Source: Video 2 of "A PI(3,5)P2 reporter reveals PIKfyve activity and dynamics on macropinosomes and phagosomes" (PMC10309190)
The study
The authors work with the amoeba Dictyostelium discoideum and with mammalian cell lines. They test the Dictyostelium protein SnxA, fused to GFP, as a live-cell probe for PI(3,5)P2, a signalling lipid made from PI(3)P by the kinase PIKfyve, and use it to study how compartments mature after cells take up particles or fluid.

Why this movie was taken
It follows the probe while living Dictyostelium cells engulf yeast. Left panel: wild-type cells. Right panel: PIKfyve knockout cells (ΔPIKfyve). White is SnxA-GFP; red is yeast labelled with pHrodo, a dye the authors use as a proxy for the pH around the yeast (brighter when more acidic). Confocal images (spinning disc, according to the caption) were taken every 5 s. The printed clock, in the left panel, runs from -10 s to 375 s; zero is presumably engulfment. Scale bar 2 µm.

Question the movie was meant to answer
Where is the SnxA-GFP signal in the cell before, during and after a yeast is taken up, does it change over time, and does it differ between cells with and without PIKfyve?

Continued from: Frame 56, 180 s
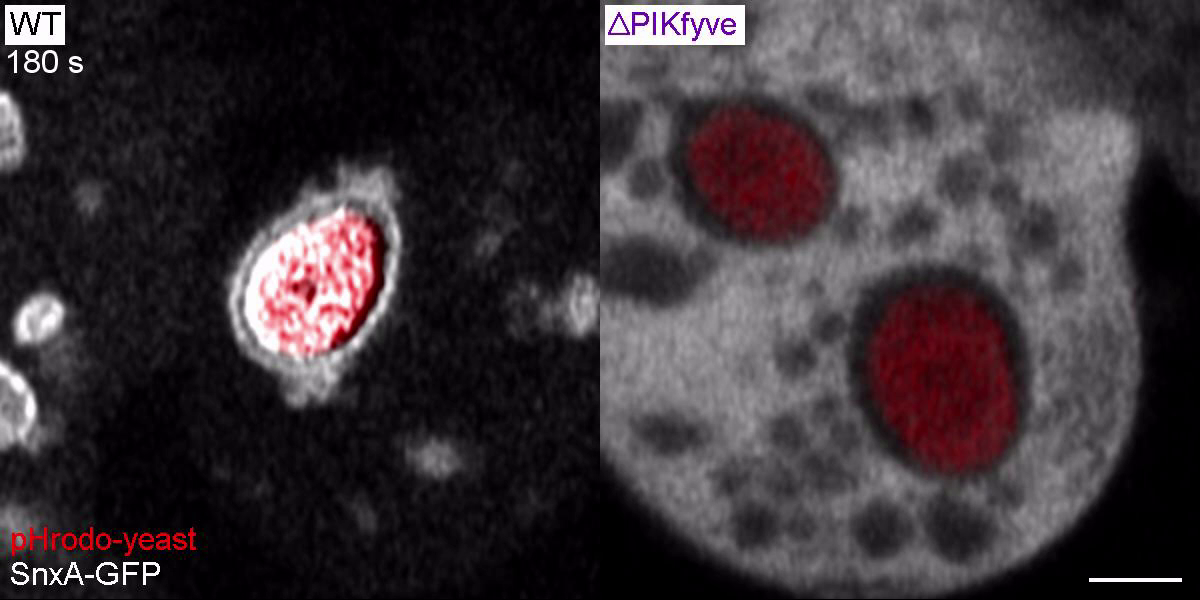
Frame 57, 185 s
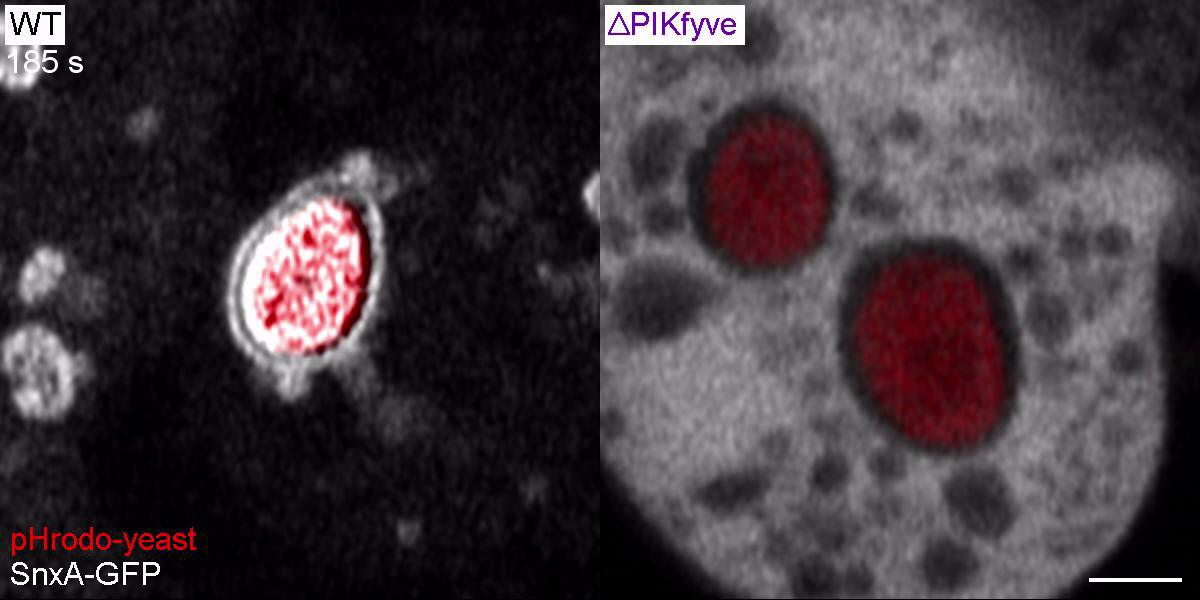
The wild-type phagosome holds both its SnxA-GFP coat and its docked endosomes, so the clustering at the two ends outlasts a single view. The clusters look more compact than at 180 s: one is now a bright knob with a faint tail, the other a small knob with a dim patch trailing away from it. Vesicles could be packing tighter, fusing or leaving focus, and 5 s steps cannot separate these. Near the first knob the coat stands away from the yeast and tapers toward the vesicles, perhaps because the membrane is drawn out there or a flattened endosome lies along it. The rest of the rim stays continuous with no clear brightening in these 5 s, so PI(3,5)P2 appears maintained, and pHrodo is nearly steady.

In the knockout, cytoplasmic movement brings the two phagosomes about 1 µm closer, still separated by cytosol, as small vacuoles shift around them. Neither gains a rim. The larger one's pHrodo is now more than twice its starting level, so its lumen has acidified while the membrane has stayed free of the probe. Crowding with other compartments still does not recruit SnxA-GFP without PIKfyve.

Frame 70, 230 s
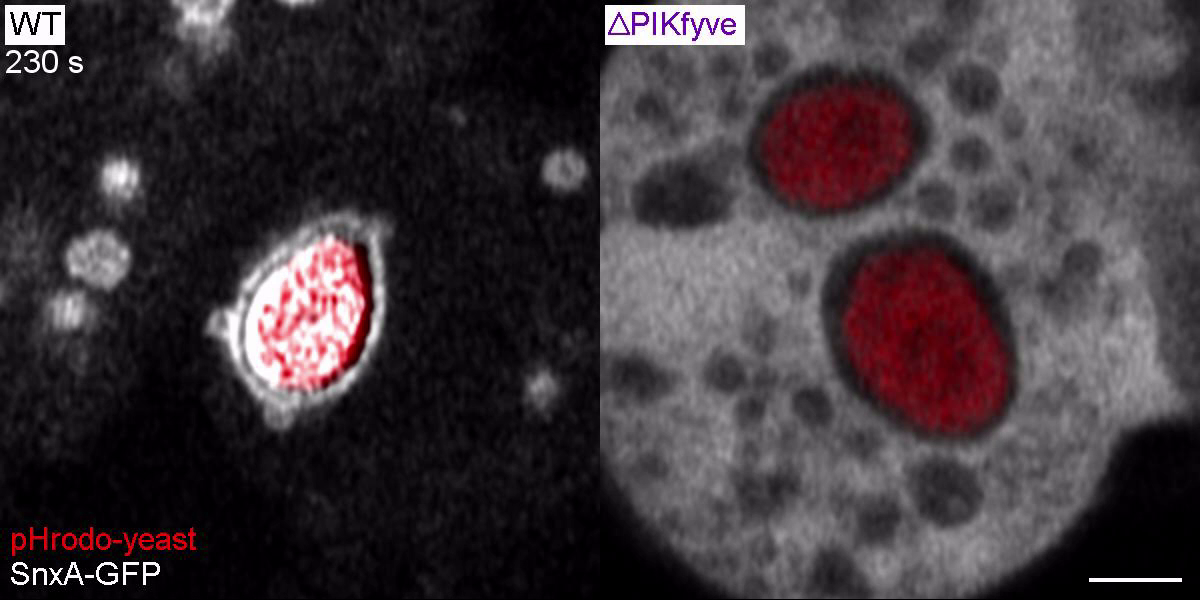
The wild-type phagosome keeps its SnxA-GFP coat while losing much of its visible docked-endosome cargo, so PI(3,5)P2 is being maintained even as attached vesicles turn over. The clusters at its ends thin unevenly. A large knob at 190 s gives way to a dim vesicle at 200 s and a low bump at 205 s; a round vesicle is there at 215 s, but only a hazy, tapered end remains at 220 s. By 230 s just a few small bumps are left, so the earlier excess of docking over release did not last.

Fusion would explain this loss, but so would detachment or rotation out of the plane. The phagosome does not clearly enlarge, and its coat levels off from about 190 s. Proximity alone is not enough for docking: a large, teardrop-shaped endosome nearby at 190 s never visibly attaches. pHrodo has also levelled off, at a little over four times its starting level.

In the knockout, the phagosomes nearly touch at 220 s and small vacuoles gather beside them, yet both remain unrimmed, with cytosolic probe. The larger one's pHrodo keeps rising, to almost three times its starting level.

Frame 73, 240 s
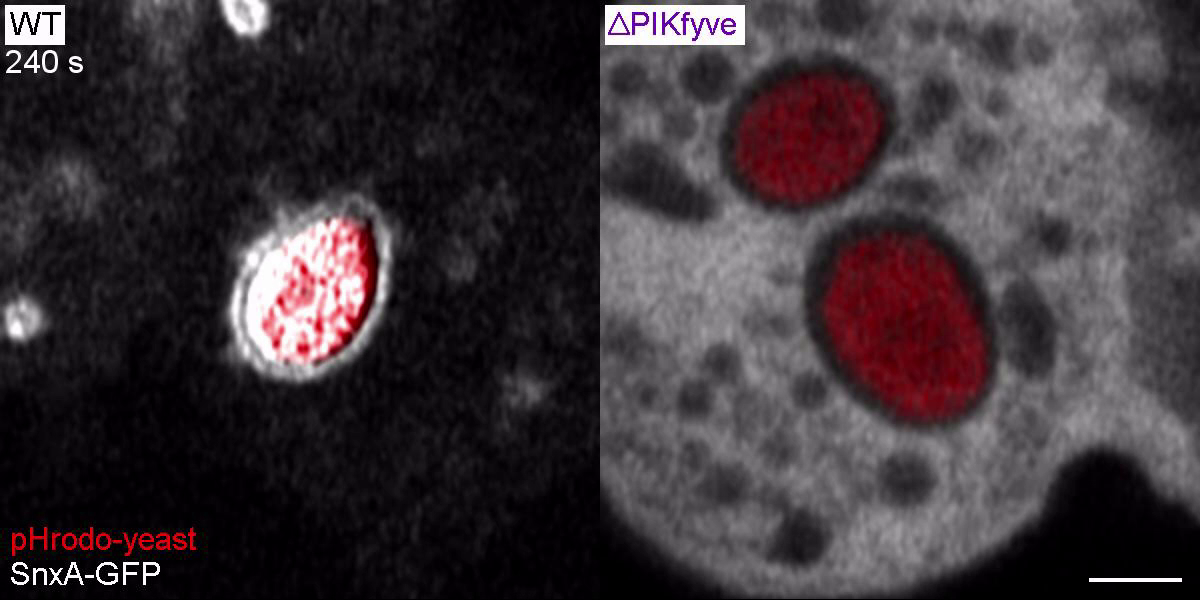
The wild-type phagosome clears most of its remaining docked endosomes while keeping a continuous SnxA-GFP coat, so PI(3,5)P2 on its own membrane does not depend on a visible crowd of attached vesicles. At 235 s a bright knob still projects from one flank and a ringed vesicle lies just off the pointed end. By 240 s the vesicle is gone from view and the flank is nearly smooth, with a small bright spot flush with the coat near where the knob had been. A docked endosome flattening into the phagosome membrane would look like this, and fusion is a reasonable guess, but rotation or movement out of focus would too. Only faint patches remain outside the rim. The phagosome does not enlarge, and pHrodo is steady.

In the knockout, an elongated vacuole comes to lie alongside the larger phagosome and another near the gap between the two, again showing that closeness does not need PIKfyve. Both phagosomes remain unrimmed amid cytosolic probe, with no clear pHrodo rise.

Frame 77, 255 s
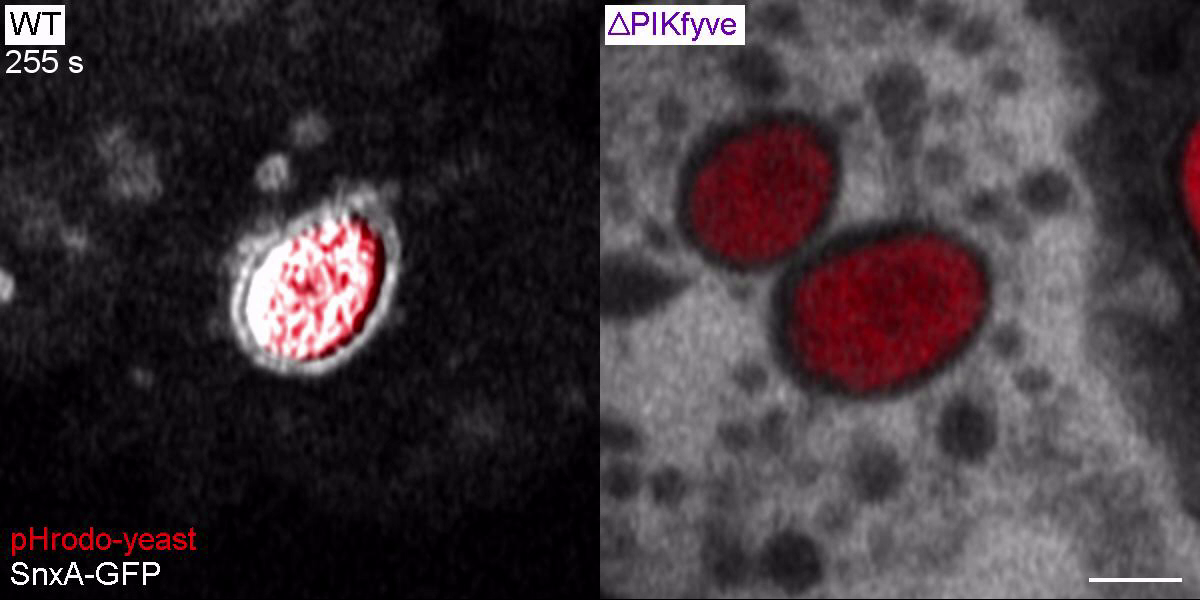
The wild-type phagosome is still exchanging contacts with endosomes while its own SnxA-GFP coat persists. A bright knob projects from the flank again at 245 s, where only a flush spot remained at 240 s. That weakens my fusion guess there, since rotation or focus could have hidden the same vesicle, although a new arrival is possible. The knob is gone by 250 s, when a small, intense vesicle sits at the pointed end; 5 s later only a hazy bump remains, with another vesicle just off the flank. Attachments thus seem to last seconds in this plane, by fusion or release, while the rim stays continuous without clear brightening. PI(3,5)P2 therefore appears to be at a steady level, and pHrodo is steady.

The knockout pushes vacuole-poor cytoplasm into its former surface notch by 250 s, probably a new pseudopod. Its larger phagosome then swings round sharply, nearly touching its neighbour by 255 s. Neither gains a rim. The larger one's pHrodo has crept up to about three times its starting level, still below the wild-type plateau.

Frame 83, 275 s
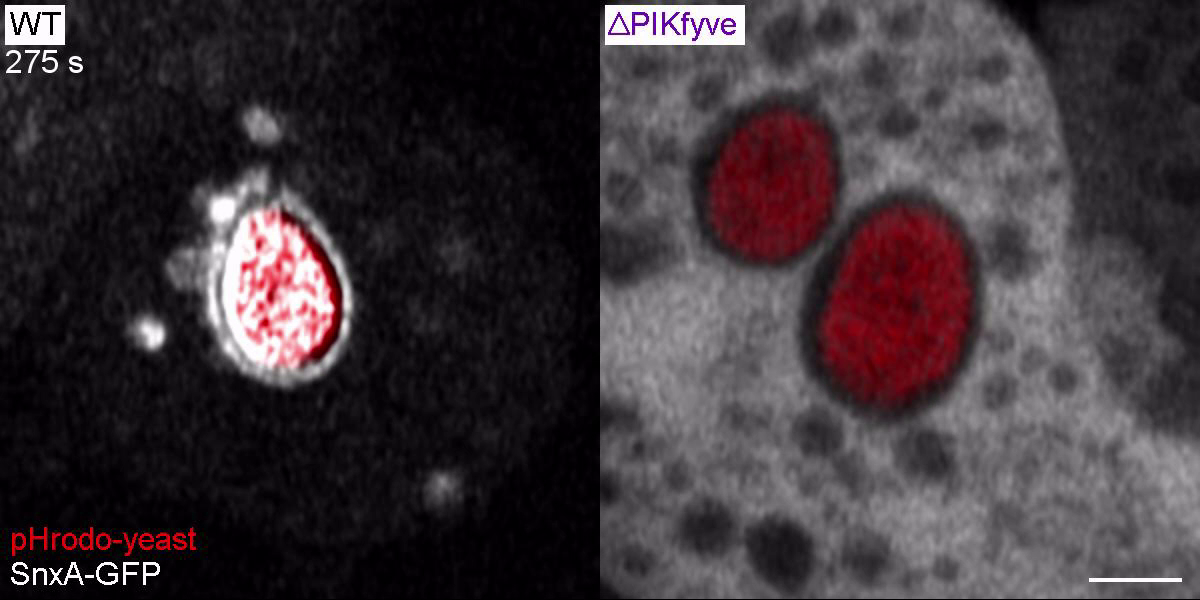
The wild-type phagosome gathers endosomes again while its SnxA-GFP coat stays continuous, so docking continues in waves well after PI(3,5)P2 reached a steady level. A ringed vesicle meets the flank at 260 s, and a broad bump sits there at 265 s. The bump fades to haze at 270 s, and a dim vesicle is there at 275 s. A small, intensely labelled endosome stays attached near the pointed end from 265 to 275 s, probably the same one, so my view that attachments last only seconds was too general. At 270 s a bump appears at the blunt end; by 275 s it is gone, and a bright vesicle lies off the flank. That may be a release, though it could be a new arrival. The coat and pHrodo show no clear gain.

In the knockout, the larger phagosome turns upright beside its neighbour, a thin strip of cytosol between them. Both remain unrimmed. But a third, acidified phagosome, in a dimmer neighbouring cell partly in view, carries a thin line of probe about 1.5 times its cytosol at 260-265 s. That could be weak PIKfyve-independent membrane binding or a dense layer of cytoplasm; the glimpse is too brief to decide.

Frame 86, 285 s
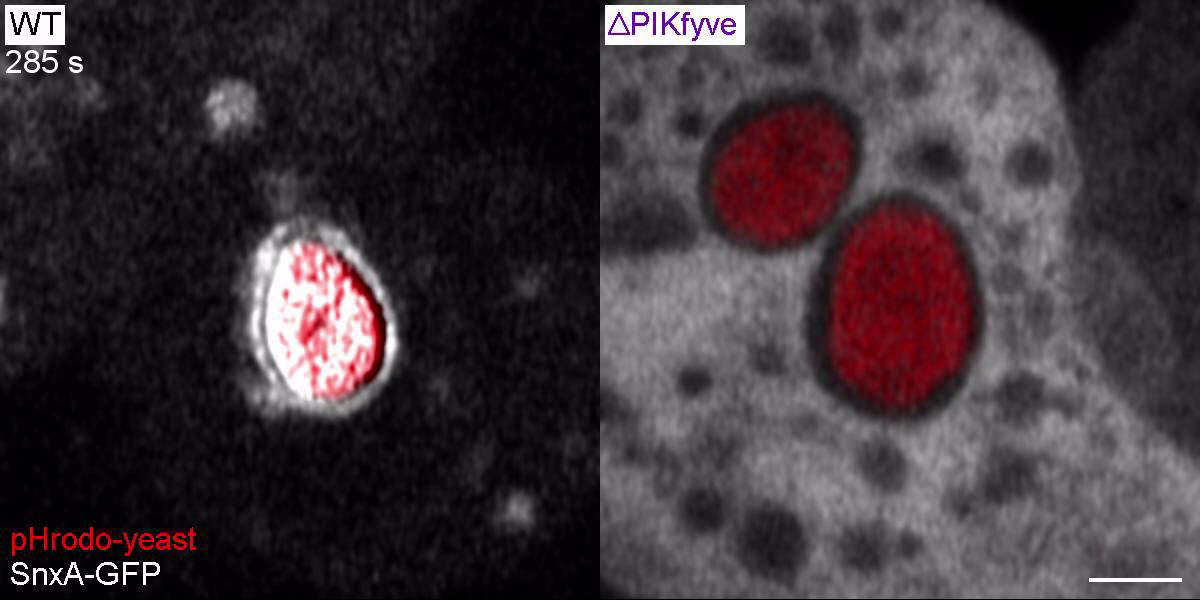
The wild-type phagosome loses its latest wave of docked endosomes while its SnxA-GFP coat persists, so attachment again turns over faster than the PI(3,5)P2 on its own membrane. At 280 s the intense endosome near the pointed end appears smaller and dimmer within a beaded cluster, and a dim vesicle sits just off the flank. By 285 s the phagosome has shifted about 1 µm away from that side. Its flank is nearly smooth but has a slightly thickened, beaded coat, with only haze beyond both ends.

Endosomes flattening or fusing into the membrane would fit the thickened coat. The movement could also have torn weak tethers, or carried the vesicles out of focus; none is visibly left behind. The coat and pHrodo show no clear overall gain.

In the knockout, the two phagosomes keep turning, still tightly paired but not merging, as vacuoles flow past. Both remain unrimmed with cytosolic probe, while the larger one's pHrodo, now over three times its starting level, is still rising slowly.

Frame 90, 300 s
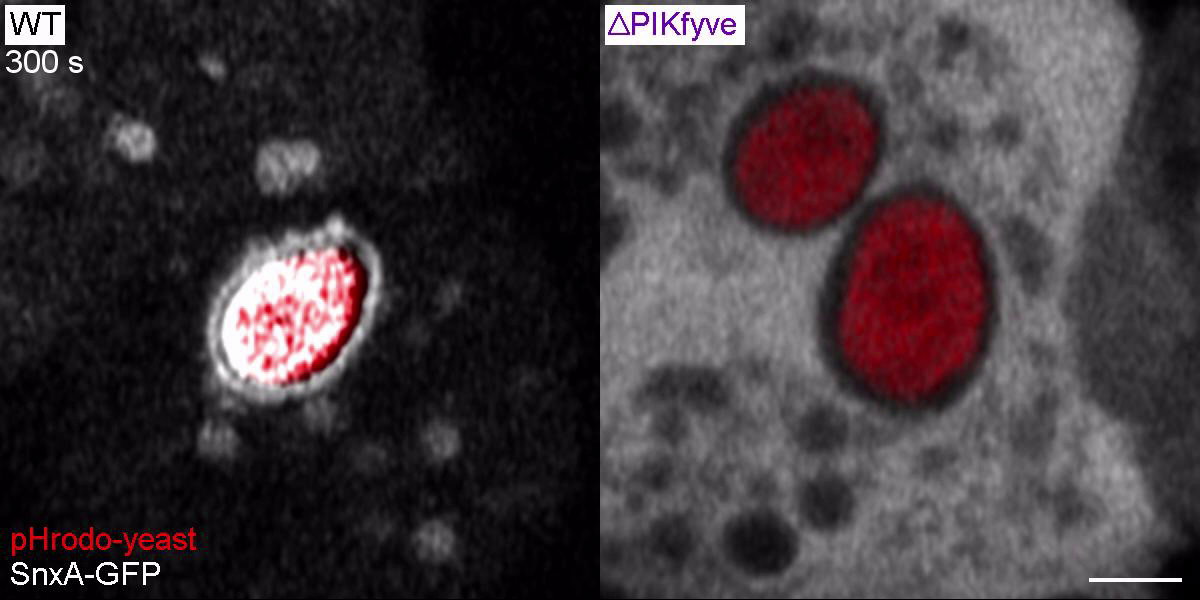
The wild-type phagosome turns within the cytoplasm and picks up a few endosomes again, while its SnxA-GFP coat stays continuous and at most slightly weaker than its plateau, so much of the PI(3,5)P2 is still there. The flank that was thickened and beaded at 285 s has an ordinary, thin coat by 300 s. Endosomes may have merged into it, but rotation could have turned them out of the plane. A vesicle pair hangs near one end at 290 s, where only a small attached knob shows at 295 s. That knob is gone by 300 s, with a dim vesicle just beyond, so release is as plausible as fusion. A knob at the opposite end persists from 295 to 300 s. Free endosomes also touch: one carries a small bud at 295 s, and two lie joined at 300 s, so contacts are not limited to the phagosome. pHrodo is steady.

The knockout extends its margin by over 1 µm between 295 and 300 s, as vacuole-poor cytoplasm, probably a pseudopod or bleb. Motility thus continues without PIKfyve, while both phagosomes remain paired and unrimmed and pHrodo stays at over three times its starting level in the larger one.

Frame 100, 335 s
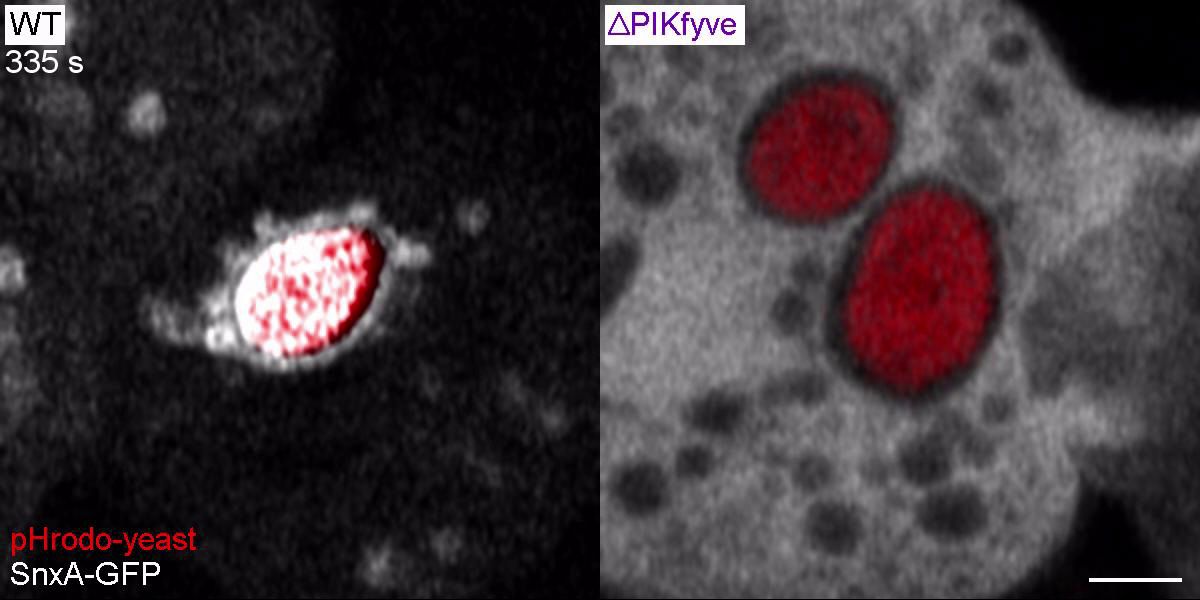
The wild-type phagosome enters another wave of endosome contacts as its SnxA-GFP coat begins to fade. A small ringed vesicle sits at one end at 305 s and 310 s, still round and separate, so touching the phagosome does not commit it to rapid fusion. It is gone by 315 s, while beaded material thickens the opposite end. A bright ringed vesicle sits at that end at 325 s. By 335 s several knobs stud the phagosome, and a beaded tail extends about 1.5 µm outward, probably a chain of endosomes tethered to one another, although a tubule budding off is possible. Between the clusters the coat is about 15% weaker than at 300 s. PI(3,5)P2 may be starting to leave or be turned over, though bleaching, tilt or focus could contribute. pHrodo is steady, so the lumen stays acidic.

The knockout remodels its margin: by 335 s the edges have drawn back on both sides of a broad, dimmer region, probably a neighbouring cell or thin cytoplasm. Its larger phagosome tips onto its side by 320 s and is nearly upright again by 335 s. Despite this motility and many nearby vacuoles, both phagosomes remain unrimmed, with pHrodo rising slowly.

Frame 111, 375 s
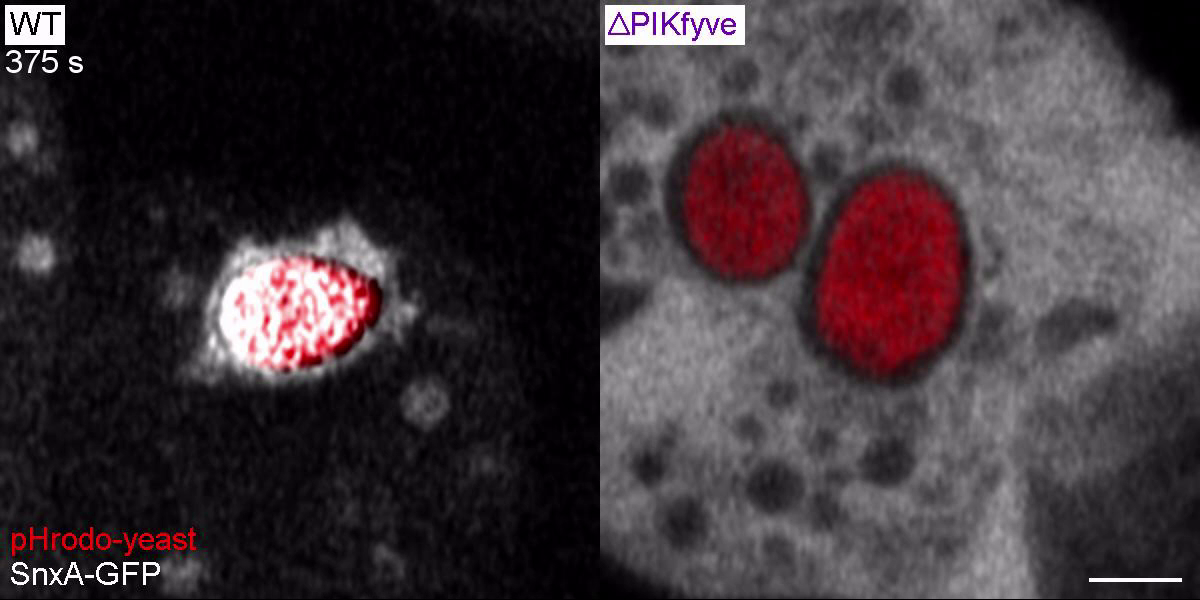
The wild-type phagosome ends the movie still coated with SnxA-GFP and still collecting endosomes, so PI(3,5)P2 lasts for minutes after it appears, although the coat is now about a quarter weaker than at its brightest near 190-225 s. Turnover of the lipid would do this; bleaching or tilt may add. The beaded tail collapses to haze by 340 s, which fits loosely tethered vesicles better than a stable tubule. Two knobs on one flank at 350 s are probably the pair on the same flank at 360 s, after the phagosome has swung round. Turning with it would mean they are truly tethered. They persist at 365 s, then give way by 375 s to a broad, hazy thickening; merging, flattening or defocus could each explain this. A nearby two-lobed endosome never visibly docks. pHrodo stays high.

The knockout refills its marginal notch by 360 s, showing continued motility, and its paired phagosomes turn without merging. Neither ever gains a rim, supporting PIKfyve dependence. The larger one's pHrodo reaches almost four times its starting level and has not levelled off, so it acidifies, but slowly. Earlier work found slower, weaker proton-pump delivery without PIKfyve (PMC6382210), but one cell per strain cannot establish that here.

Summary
Dictyostelium engulfs yeast by actin-driven phagocytosis, then remodels the sealed phagosome by acidifying it and changing its lipids. The wild-type cell already holds SnxA-GFP on endosomes at -10 s, probably because they carry PI(3,5)P2, but its new phagosome lacks a convincing coat for about two minutes. Its pHrodo gains about 15% by 20 s, climbs steadily from 50 s and levels off near 190 s at a little over four times its start. Endosomes stay beside the phagosome from 60 s and press against it by 120 s. A halo at 130-135 s becomes a nearly complete SnxA-GFP rim by 140 s, which brightens until about 190 s, holds to about 290 s and fades by roughly a quarter by 375 s. Endosomes attach in waves, capping both ends at 180 s, thinning by 240 s and returning by 275 and 335 s; fusion is never resolved.

The knockout closes its cup and stays motile, but SnxA-GFP remains cytosolic. Its larger phagosome still acidifies, rising slowly to almost four times its starting pHrodo, with no plateau by 375 s.

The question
In wild type, SnxA-GFP marks endosomes before and during uptake, with no distinct rim at the phagocytic cup or new phagosome (-10 to 45 s). It appears on the phagosome at 130-140 s, peaks around 190-225 s and is still there, weaker, at 375 s, while also marking endosomes clustered around it. In the knockout, it stays cytosolic, and both followed phagosomes and the vacuoles remain unrimmed throughout.

The movie answers clearly for these cells: localization changes with time and differs between strains. The timing agrees with the roughly 120 s reported elsewhere (PMC13143211). Early weak signal is less certain because yeast signal obscures the wild-type phagosome's edge. One observation does not fit neatly: a phagosome in a neighbouring cell of the knockout panel shows a thin line of probe about 1.5 times its cytosol at 260-265 s. Lipid specificity and reproducibility need other evidence.

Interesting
1. Acidification begins before the rim is detectable in wild type, and proceeds at less than half the rate in the knockout. Some acidification does not need PIKfyve, as earlier work found (PMC6382210). Confidence is high for the order and for the knockout's rise, low for strain rates, since there is one cell each and display scaling may differ. Ratiometric pH dyes with a labelled V-ATPase subunit in many cells would test this.

2. Endosomes touch the phagosome before its rim appears, then many stay attached without resolved fusion. In other work PIKfyve is needed both for macropinosomes to cluster at phagosomes and to fuse with them (PMC13143211), so nearby vacuoles in the knockout probably are not docked. Whether attached vesicles fuse here is a guess. Dextran-loaded endosomes and fast 3D imaging could measure content transfer.

3. The rim emerges within about 10-20 s, strengthens for nearly a minute, then fades while endosomes are still attached. Synthesis may end as PIKfyve leaves, followed by turnover. Another wild-type phagosome in this study also gains a SnxA-GFP coat by about 180 s that fades after about 300 s. Confidence is moderate for the time course, low for mechanism, since bleaching and tilt could add to the fade. Co-imaging PI(3)P and PIKfyve, then inhibiting PIKfyve after recruitment, would help.

4. The faint line on the neighbouring knockout-panel phagosome may be weak PIKfyve-independent binding or dense cytoplasm. Confidence is low. Comparing SnxA-GFP with free GFP around many late phagosomes in knockout cells would decide.

